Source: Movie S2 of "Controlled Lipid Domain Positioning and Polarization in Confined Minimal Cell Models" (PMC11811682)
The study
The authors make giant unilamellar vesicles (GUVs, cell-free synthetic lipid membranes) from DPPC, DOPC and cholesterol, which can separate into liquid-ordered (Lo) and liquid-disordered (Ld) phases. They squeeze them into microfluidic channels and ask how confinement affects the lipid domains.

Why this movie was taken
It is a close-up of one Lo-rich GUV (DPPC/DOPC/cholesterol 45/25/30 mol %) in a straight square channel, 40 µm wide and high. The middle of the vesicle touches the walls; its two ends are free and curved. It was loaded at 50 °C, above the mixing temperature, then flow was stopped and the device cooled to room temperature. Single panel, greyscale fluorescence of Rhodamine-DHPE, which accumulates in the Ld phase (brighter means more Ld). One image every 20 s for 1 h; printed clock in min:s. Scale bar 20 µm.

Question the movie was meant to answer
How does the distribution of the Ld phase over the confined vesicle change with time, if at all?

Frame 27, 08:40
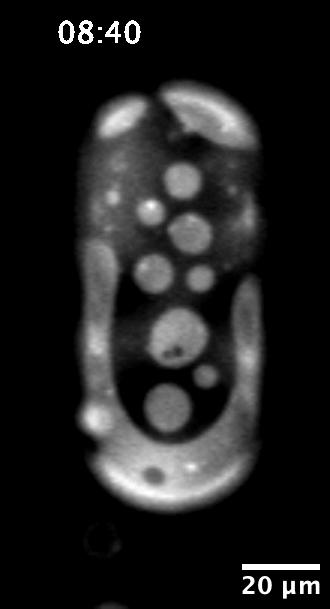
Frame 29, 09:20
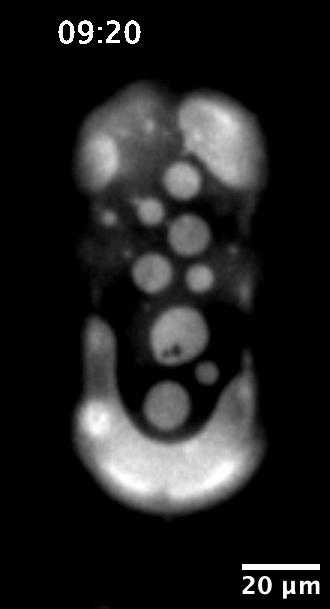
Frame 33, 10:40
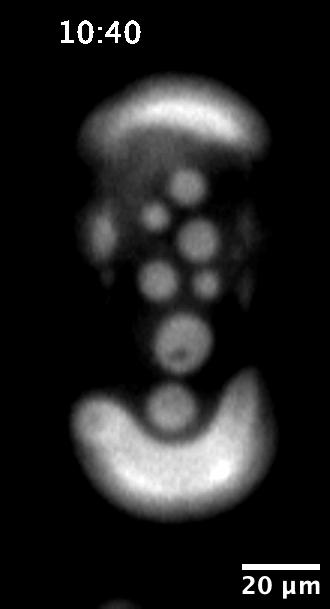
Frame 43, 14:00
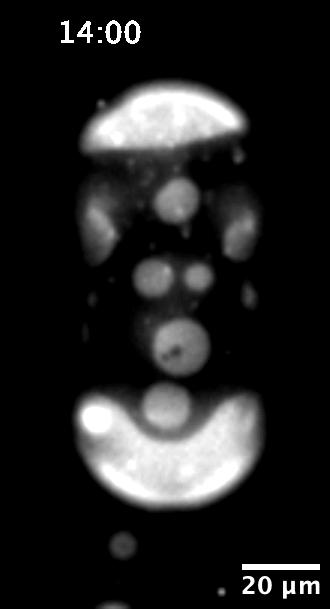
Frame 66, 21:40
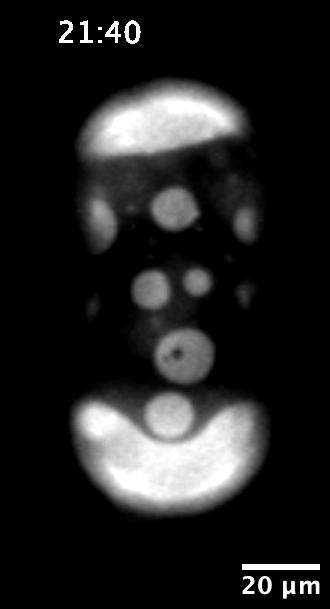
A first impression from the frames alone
Confinement ends with an Ld cap at each end and a mainly Lo middle, instead of one merged Ld domain. Seen: from 10:40 to 60:00 Ld lipid occupies both free ends, the middle is mostly Lo, and the caps show no sign of merging. Established: line tension alone favours one Ld domain, and softer Ld costs less to bend. Inference: curved ends may stabilise Ld, but slow transport past the Lo middle or early flow could also leave two caps. The movie does not separate these.

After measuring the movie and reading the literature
Confined vesicle gathers fluid lipid at both ends
A lipid vesicle squeezed in a tiny channel and cooled collects its less abundant, more fluid lipid as a separate cap at each free end; the two caps stay apart for the hour filmed, which is what the authors themselves report and explain.

A membrane that separates into two fluid phases should end with one domain of each, because boundary costs energy. Here it does not. From about 10:40 the minority Ld phase covers both free ends of the confined vesicle, and the caps do not join in the remaining 50 min. Why is inferred, not shown: no vesicle was reheated, released or followed longer.

The pixels bear out what was seen. The pole-minus-body index goes from -0.26 and +0.12 at 07:00 to 0.76 and 0.57 at 60:00, and no threshold from 45 to 90 connects the ends after frame 26. Late cap growth is partly local: a side-wall domain joins the top cap around frames 116-120, and the bottom step is mostly a touching face domain. The middle is mainly Lo but keeps Ld domains at 60:00.

It repeats in 2 of 2 Lo-rich channel vesicles filmed. In the one Ld-rich channel vesicle, Lo takes both ends, and pillar vesicles carry Lo at their free regions. That inversion counts against the reader's softness idea as the main cause.

Some measurements do not fit neatly. All three isolated face domains drift downwards, 2.5-7.6 µm in 46 min, the top one away from its nearer cap; slow flow or uneven wall contact cannot be excluded. In Table S2, 19 of 53 Ld-minority vesicles have two strong Ld poles, 14 have one and 20 have none; 4 have Lo at both poles. Two caps is common, not inevitable, and the reader's refuting condition (one cap as often as two) is nearly met. Line tension plus kinetic trapping remains the best explanation, about 75%.

The source paper already says this. Fig. 2C shows this vesicle; the text states that one domain forms at each tip, that strict minimization would favour one pole, and that two poles reflect kinetic trapping. It adds unconfined controls, three channel widths and 82 scored vesicles.

Two leads are not discussed there: a one-sided median profile in 20 µm channels, and, in 1 of 2 vesicles, an apparent connected Ld frame that opens before the caps form. Projection could mimic the frame. Other opened work pins soft domains at curved sites or finds fluid lipid at bacterial hemispheres, with different mechanisms. Verdict: real, repeated, already reported; low interest as a new finding.

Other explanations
1. Softer Ld prefers curved ends (the reader's inference), about 10% as the main cause. For: established on scaffolded membranes. Against: the stiffer Lo takes the curved ends in the Ld-rich vesicle and in pillar vesicles; the authors call the end curvature too low. A small bias is not excluded.
2. Early or residual flow leaves two caps, about 8%. For: three of three tracked face domains drift the same way, 2.5-7.6 µm in 46 min, so some slow membrane movement or uneven wall contact exists. Against: tubes clamped, both ends fill, length steady. Flow was not measured.
3. A true two-cap equilibrium, about 5%. Against: one-capped vesicles are common (14 of 53). Not tested directly.
4. Imaging artefact, about 2%. Against: two-colour S1 shows the complementary Lo body.

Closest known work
PMC11811682 (source, opened): same vesicle, same observation, same explanation; nothing in the main claim is left as new.
PMC7474073 (opened): scaffolded vesicles on cubes and dumbbells keep several pinned domains because curvature competes with line tension. Same: geometry stops full merger. Differs: micron-scale supported membrane; there softer Ld prefers curvature, here the minority phase takes the ends.
PMC13706962 (opened): 2D simulation of a two-phase vesicle in a narrow channel; soft phase gathers at both tips early. Differs: driven flow, bending-led, theory.
PMC6432855 (opened): fluid lipid on the hemispheres and stiffer lipid at the equator of Streptococcus pneumoniae. Differs: living cells, bending explanation.
PMC3565373 (not opened, abstract only): adhesion splits a membrane into segments of different composition; theory.
Source refs 17 and 18 (pancake-squeezed and gel-squeezed vesicles) known only from the source text.

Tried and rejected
My earlier statement that face domains 'move little and change little' was wrong: the drift-corrected test shows 2.5-7.6 µm of same-direction movement and 4-24% area loss, so it is no longer used as evidence for trapping. Retraction speed of the side strips: tip positions jumped when strips broke, not reported. Vesicle length or Ld fraction as predictor of one against two poles: no significant difference (p = 0.62 and 0.24). Cap brightness as lipid amount: rejected (saturation, refocus). Frame 112 of the second S1 vesicle: segmentation outlier (length 172 against about 135 px).

